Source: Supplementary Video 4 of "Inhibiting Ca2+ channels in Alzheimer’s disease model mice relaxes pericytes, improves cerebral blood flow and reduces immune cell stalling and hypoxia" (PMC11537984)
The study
The authors use two-photon imaging in the cortex of living mice to ask how calcium in pericytes, the cells wrapped around capillaries, relates to capillary diameter and blood flow.

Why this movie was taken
It is disputed whether pericytes beyond the third capillary branch from the arteriole can adjust capillary diameter. In the barrel cortex of an anaesthetised wild-type NG2-CreERT2-GCaMP5G mouse, a laser (800 nm, 220 mW) was aimed at a small spot of tissue about 15–20 µm from a capillary. Pericytes express GCaMP5G (green, brighter when calcium rises) and tdTomato (red, not a calcium signal). Red in the vessel lumen is probably Texas Red dye in the plasma; blood cells appear as dark shadows in it. The movie opens with a title card. Scale bar 5 µm; a clock in seconds is printed, reading 27.0 s in the last frame. Whether the clock starts at the injury is not stated.

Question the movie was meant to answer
After a nearby laser injury, do pericyte calcium and capillary width change, and if so where along the vessel?

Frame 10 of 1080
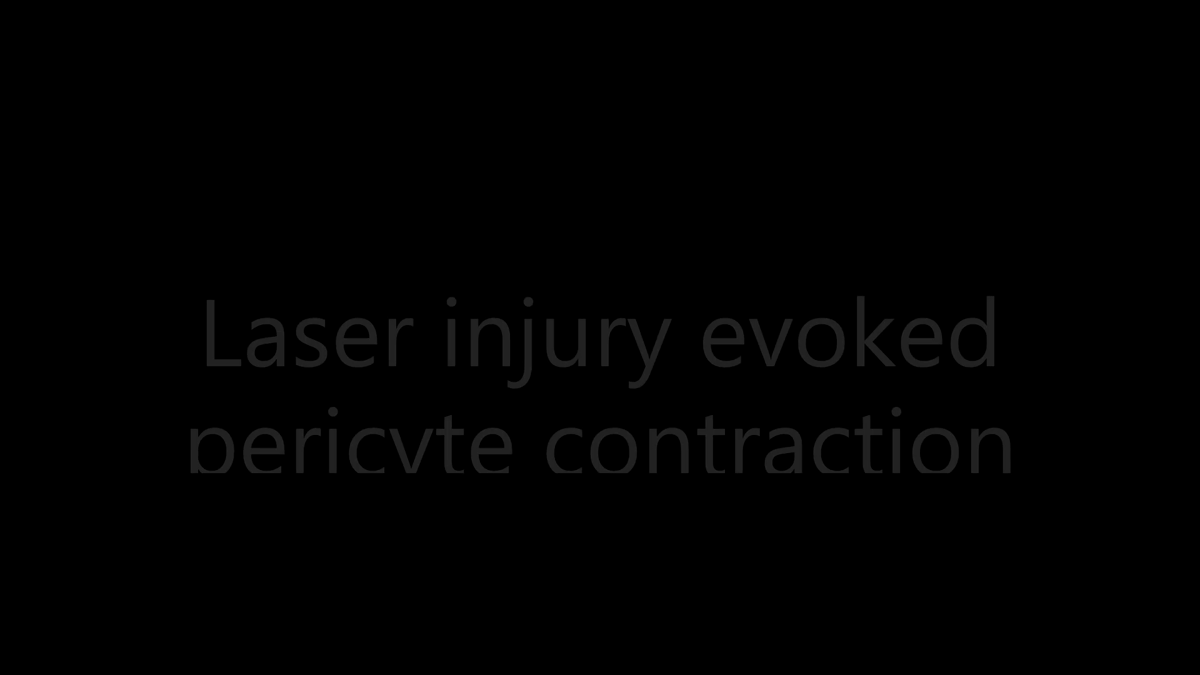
A cortical capillary is an endothelial tube only a few micrometres wide, through which red cells squeeze in single file. Pericytes sit on its outer wall, each with a bulging soma and long processes that run along and partly around the tube. Near the arteriole, pericytes are rich in smooth-muscle actin and known to contract: calcium enters through voltage-gated channels or leaves internal stores, activates myosin light chain kinase, and the cell squeezes the vessel. Because flow resistance rises steeply as a tube narrows, a small squeeze matters. Beyond the third branch, pericytes carry less of this actin, and whether they can contract is disputed.

The experiment damages a spot of tissue beside a capillary. Injured cells probably release ATP and potassium, which could raise pericyte calcium by receptors or depolarisation. GCaMP5G will report that calcium, tdTomato the cell's shape, and the plasma dye the lumen. If pericytes drive narrowing, calcium should rise first and the lumen should narrow where they grip it; direct heat damage or tissue swelling could also narrow it.

No tissue is visible yet. The title, "Laser injury evoked pericyte contraction", states the authors' interpretation, so resting calcium, diameter and flow remain to be seen.

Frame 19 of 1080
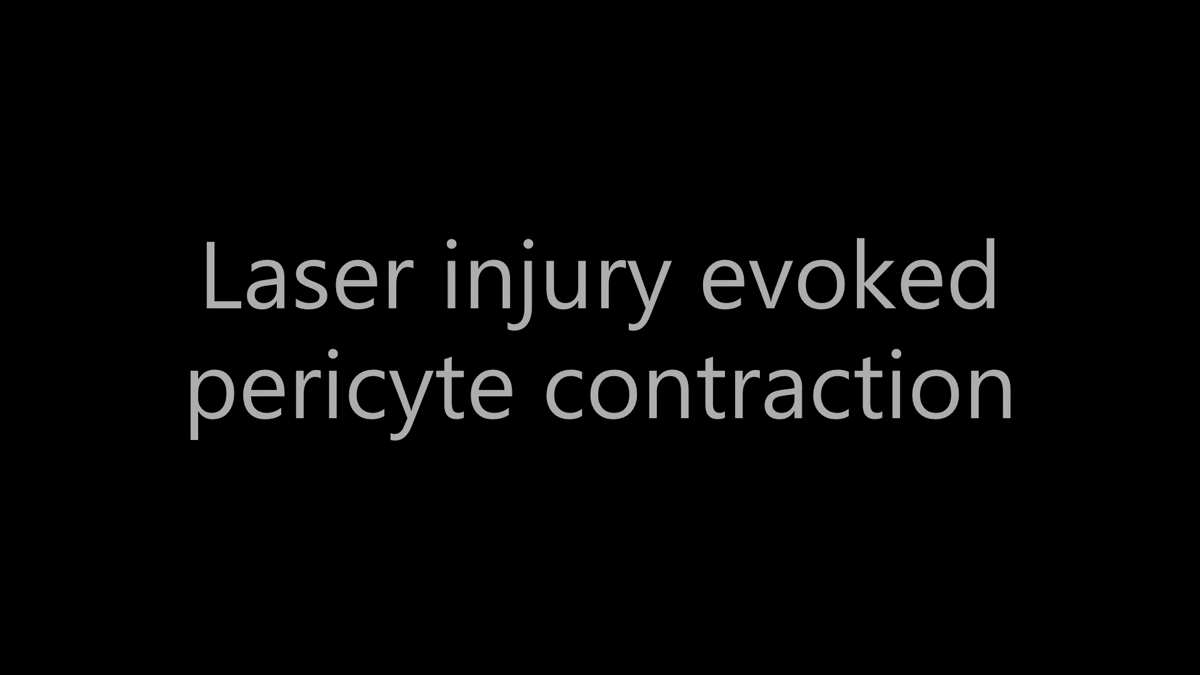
The pericyte and its capillary are still out of view: only the title card has become fully legible, so nothing has yet been learned about resting calcium, lumen width or flow, and no biological time can be counted from this interval.

One point is worth holding ready for the first tissue frames. The word "contraction" names a mechanism, whereas imaging can show only that pericyte calcium rises and the lumen narrows. In smooth muscle and contractile mural cells generally, calcium climbs first and force follows over seconds, because calmodulin must activate the kinase and myosin must then be phosphorylated and pull on actin. A narrowing that lags calcium and is deepest beneath the pericyte's soma or processes would support the title, whereas one centred on the lesion regardless of pericyte position would point instead to swelling or direct damage.

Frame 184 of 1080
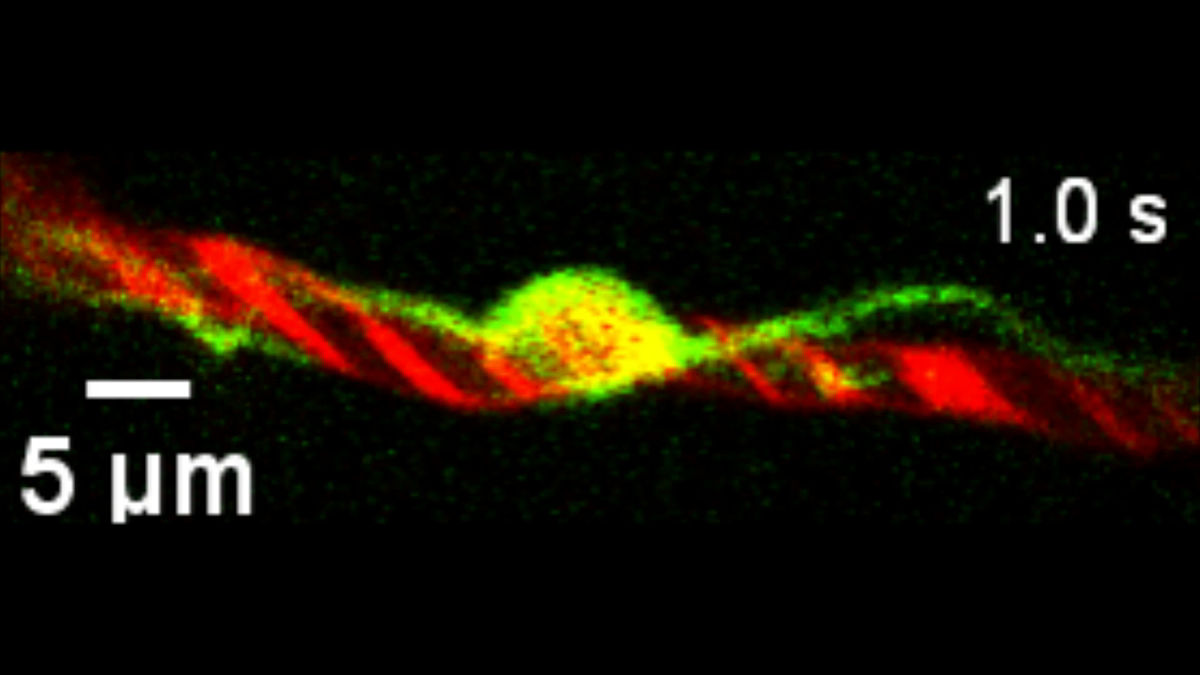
The pericyte has responded to the injury with a large calcium rise throughout the cell. At rest, from −30 to −1 s, GCaMP5G stayed weak in the soma and thin processes, apart from a brief flicker in the soma at −3 s. In the first image after injury, at 0.0 s, it is already about three times brighter in the soma and more than that in a process, and it holds there at 1.0 s. The process's tdTomato is unchanged, so this is not simply the cell moving into focus. Injury-released ATP or potassium could open the calcium entry or release that spreads this far, though direct laser excitation is not excluded.

The capillary is already slimmer along the whole stretch in view: from about 5.0 to 3.5 µm beneath one process, and by a smaller 10–25% on the soma's other flank. A neck deepest where the cell holds the tube fits local pericyte grip, but swelling could contribute. Blood-cell shadows still cross the lumen, so the vessel remains open.

The negative times place zero at the injury. With imaging interrupted there, whether calcium preceded this early narrowing cannot be told.

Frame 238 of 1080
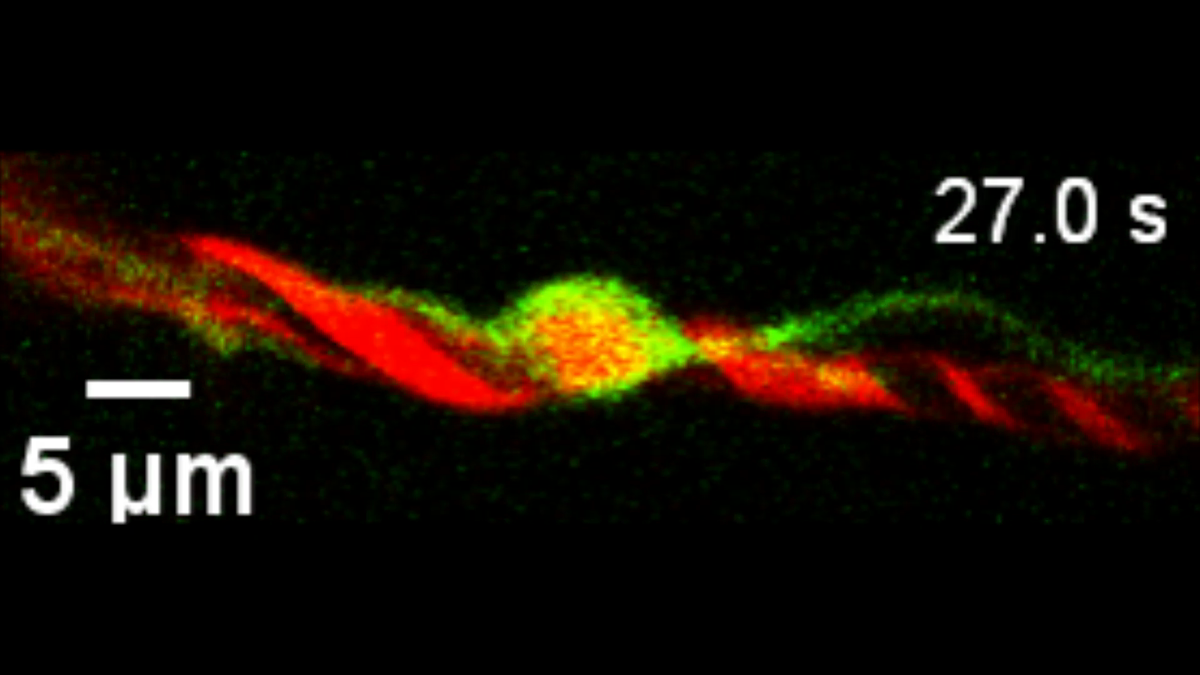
The pericyte is holding calcium above its resting level but has lost part of the initial surge. GCaMP5G stays strong in the soma and processes to about 5 s, then weakens unevenly, with a brief recovery at 19 s, until by 27 s the soma interior is dominated by tdTomato and the processes are fainter. A signal lasting this long reflects a real cellular response rather than a flash from the laser pulse. Continued entry or store release is probably competing with pumps that clear calcium; small focus shifts may add to the flicker.

The capillary keeps slimming on one side of the soma as calcium falls: beneath the process it goes from about 3.5 µm in the first 4 s to about 3.1 µm by 10–15 s and stays there, while the other flank holds its early width. Most of the constriction was present at once, but this slow extra squeeze, outlasting the calcium peak, is what slowly developing and slowly relaxing actomyosin would give; swelling remains possible. Blood-cell shadows still change position, so flow continues, although their variable spacing cannot give its speed.

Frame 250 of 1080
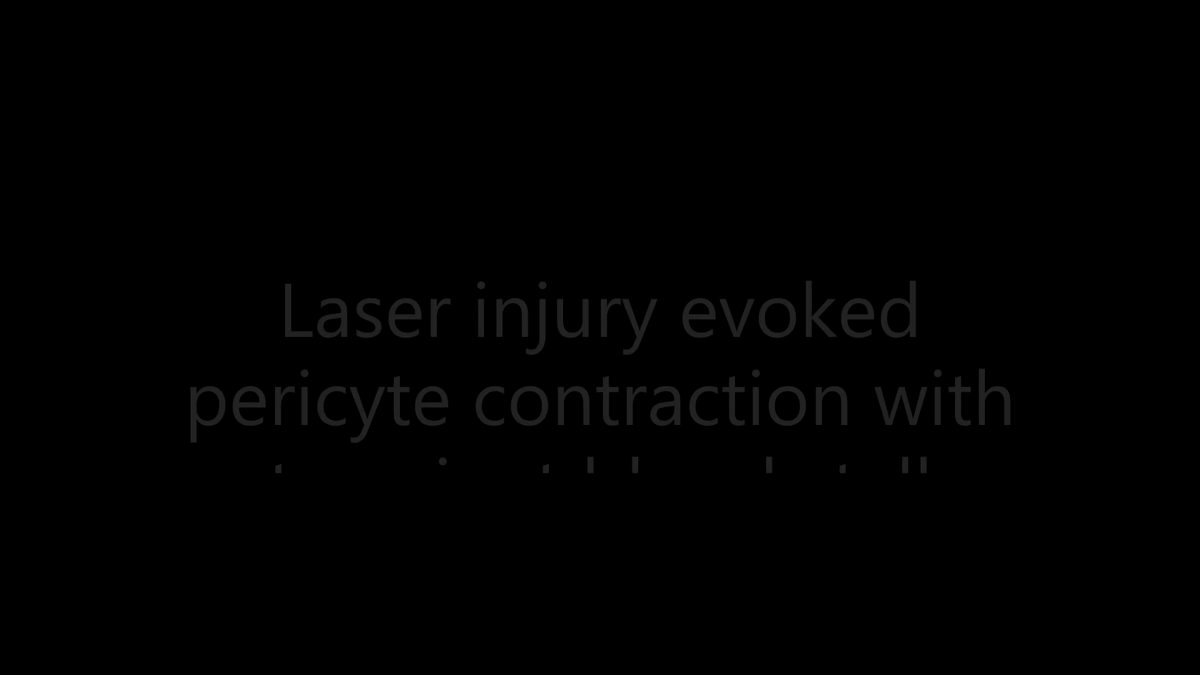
The first pericyte's record ends at 28 s, with GCaMP5G still partly raised and its capillary still slim but carrying blood cells, so neither calcium recovery nor reopening was seen. A second title now announces contraction with what is probably a "transient blood stall" (the last line is cut off). No tissue is visible, so no stall has yet been shown.

A stall would go beyond the first response: red cells must fold to pass a capillary, and stiffer white cells pass less easily, so a small squeeze could lodge one and stop the file behind it. If the pericyte causes this, blood-cell shadows should halt at a neck beneath its soma or processes after calcium rises, and move again as the lumen widens. A halt without local narrowing would instead suggest a plug, or lost driving pressure from constriction elsewhere.

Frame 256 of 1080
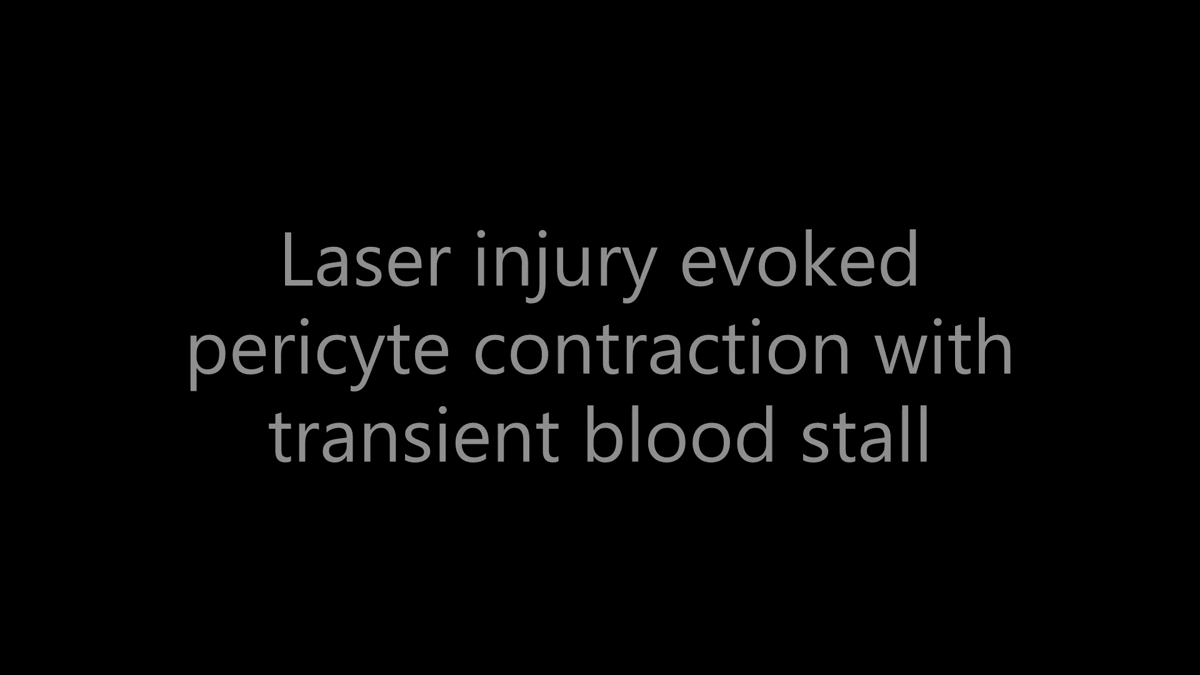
The second pericyte and its capillary are not yet in view. The title now reads in full "Laser injury evoked pericyte contraction with transient blood stall", which confirms the wording guessed earlier but shows nothing about calcium, lumen width or flow, and no biological time can be counted here.

The word "transient" adds one testable claim: the blockage must reverse. Blood-cell shadows should keep the same positions over several successive frames and then move again. If the pericyte is the cause, release should accompany falling calcium and some reopening of the lumen. If flow returns while the neck stays narrow, a lodged cell was probably pushed through by upstream pressure, with the squeeze only helping to trap it. Because red cells in flowing capillaries usually travel far between slow scans, shadows that merely look similar in two frames would not prove a stall.

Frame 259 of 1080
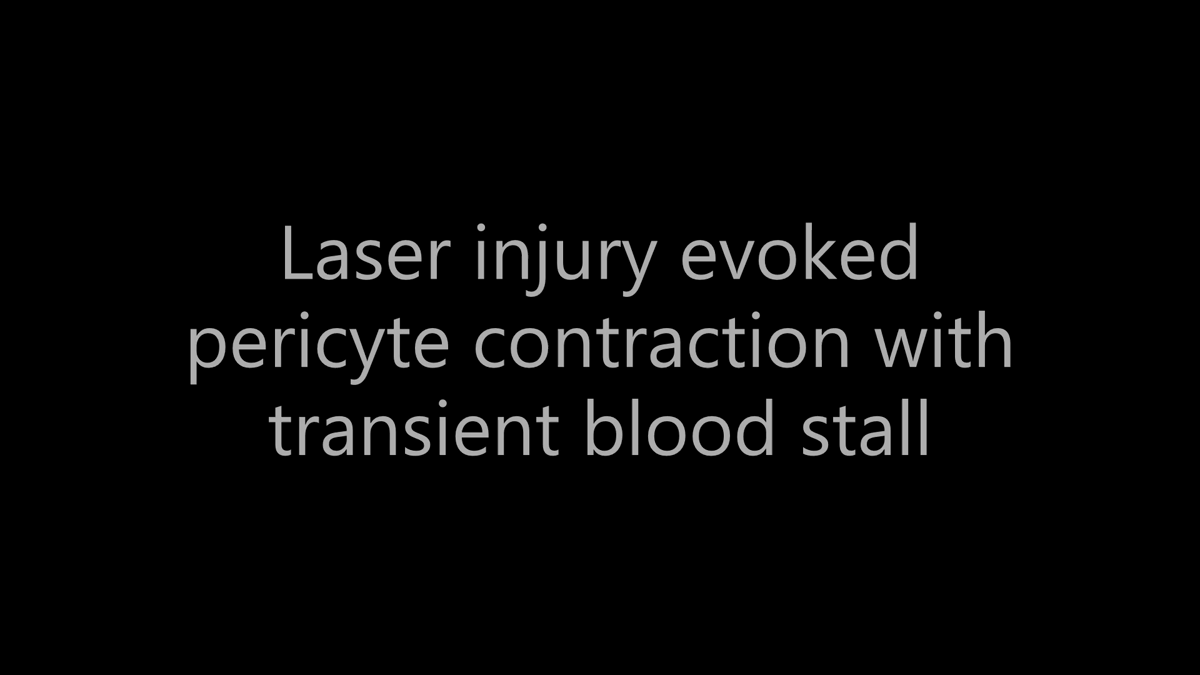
The pericyte and capillary of the next recording are still out of view. Only the same title has grown brighter, so this interval adds nothing about calcium, lumen width or blood flow, and no biological time has passed in it.

Earlier notes called the coming cell a "second pericyte", but the title does not say whether it is a different cell or the same one recorded again. This matters because a pericyte that has already been injured nearby could start with raised calcium and a slim capillary, which would make a further squeeze harder to judge. The first tissue frames before zero should help: weak GCaMP5G in the soma and processes, an evenly wide lumen and changing blood-cell shadows would indicate a resting, flowing capillary against which a stall can be measured.

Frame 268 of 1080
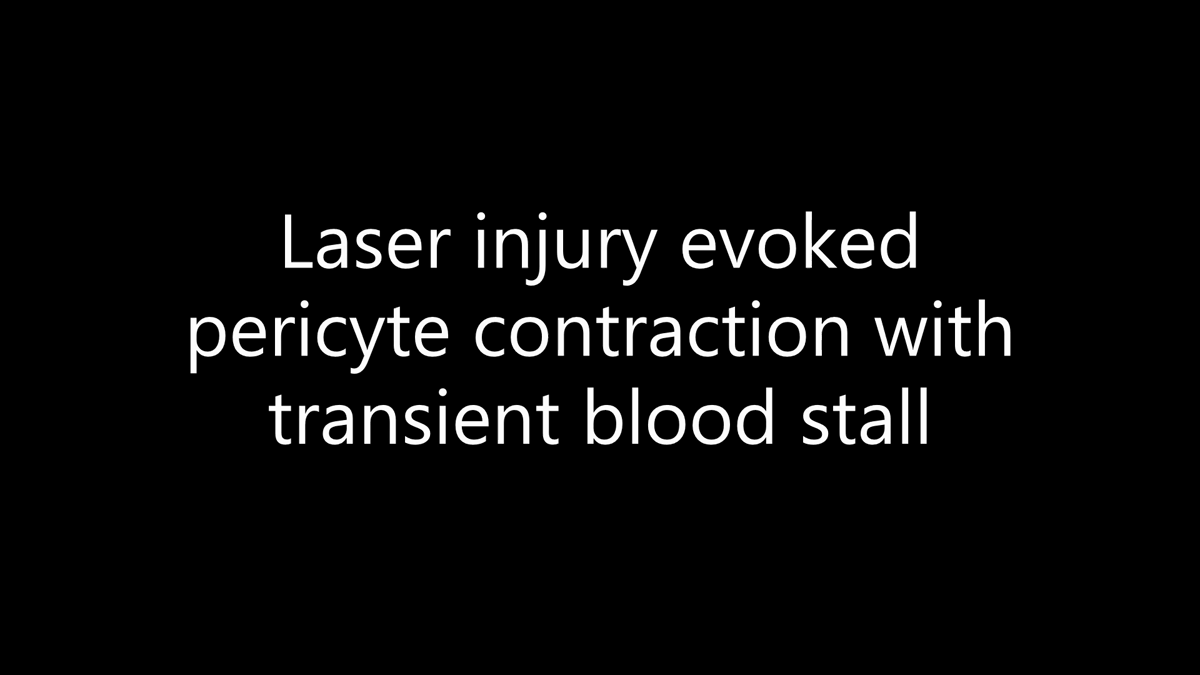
The pericyte and capillary of the next recording have still not appeared: the same title has only reached full brightness, so calcium, lumen width and flow remain unknown and no biological time has passed.

One caution applies to the stall when it comes. In other two-photon studies of mouse cortex, a small fraction of capillaries stop flowing briefly without any injury, often because a white cell lodges in them. A single halt after the laser could therefore be coincidence. The case for the pericyte would be stronger if blood cells move freely throughout the period before zero, then stop soon after its calcium rises, at a point where the lumen has narrowed under its soma or processes. Even then, one vessel can show that the events fit together, but not how often injury stalls flow.

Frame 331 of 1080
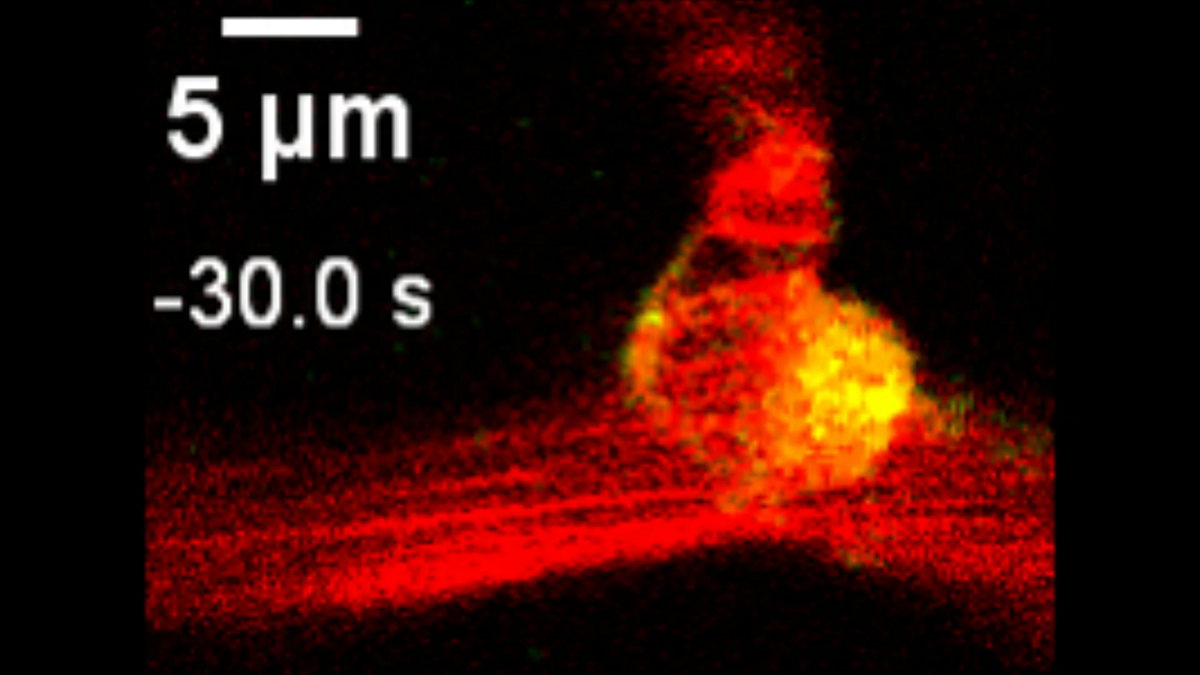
The pericyte now in view sits where a capillary branch meets a wider vessel, with its soma tucked into the angle between them and a thin process along the opposite wall of the branch. This junctional setting differs from the one described earlier, so it is probably a different cell. Gripping both sides of the branch mouth, it could alter how much blood passes between the two vessels, although flow direction is unknown.

At −30 s GCaMP5G is already clear in the soma and patchy in the process, so later rises must be judged against this baseline. The branch lumen is open, widest beside the soma and about 4–5 µm across just beyond it. A blood-cell shadow crosses the branch there, but one frame cannot show whether it is moving. Long streaks in the wider vessel are probably blood cells travelling during the scan, suggesting that it, at least, is flowing before injury.

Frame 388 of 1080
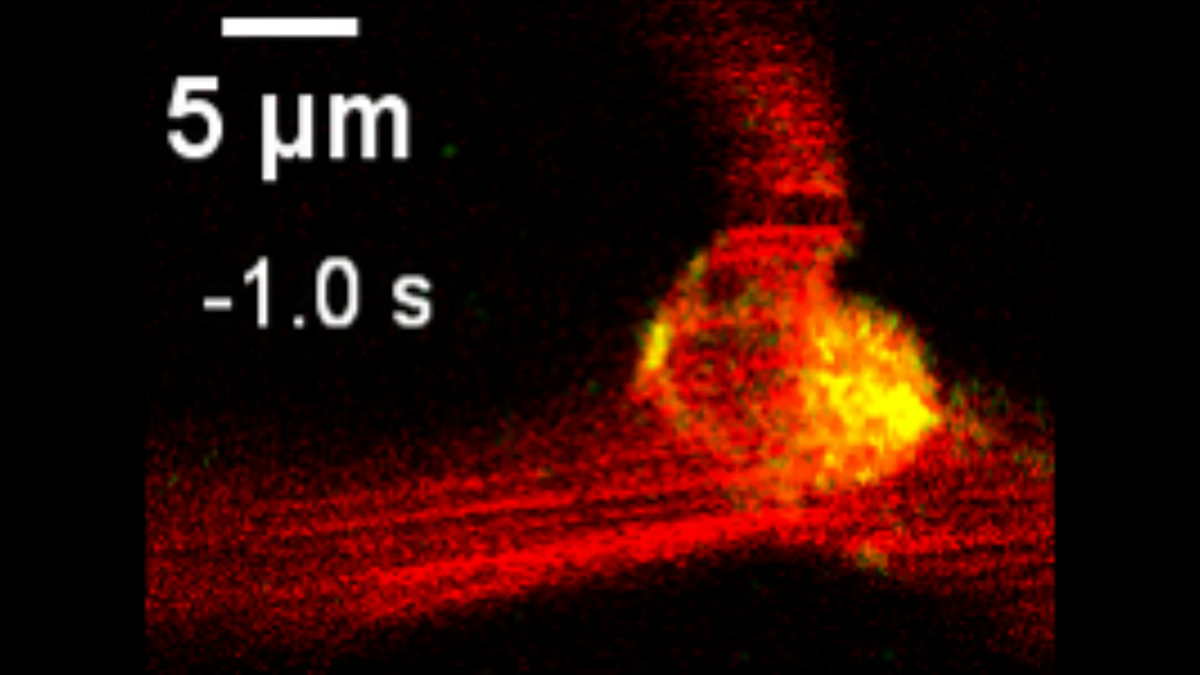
The pericyte is near rest and its capillary branch is flowing, so the pre-injury baseline is now established. From −30 to −1 s the blood-cell shadows in the branch are rearranged in every image. At −6 s, for example, a slug of cell-free plasma fills the stretch just beyond the soma, with a dark gap farther along, and both are gone by −5 s. No blockage persists here before injury, although flow speed and direction cannot be read from these snapshots.

GCaMP5G flickers in patches along the process, most clearly at −5 and −2 s, and in the soma it creeps up by about a fifth over the half minute. tdTomato rises less, so this could be a slow calcium drift, a slow focus shift or both; it is small beside any whole-cell response. In other two-photon work, capillary pericyte processes show spontaneous local calcium signals, which may contribute. The lumen shows no progressive narrowing, so any lasting squeeze or halt after zero would be a departure from this state. The dim, speckled patch at the branch mouth recurs throughout, and therefore should not later be taken for a stalled cell.

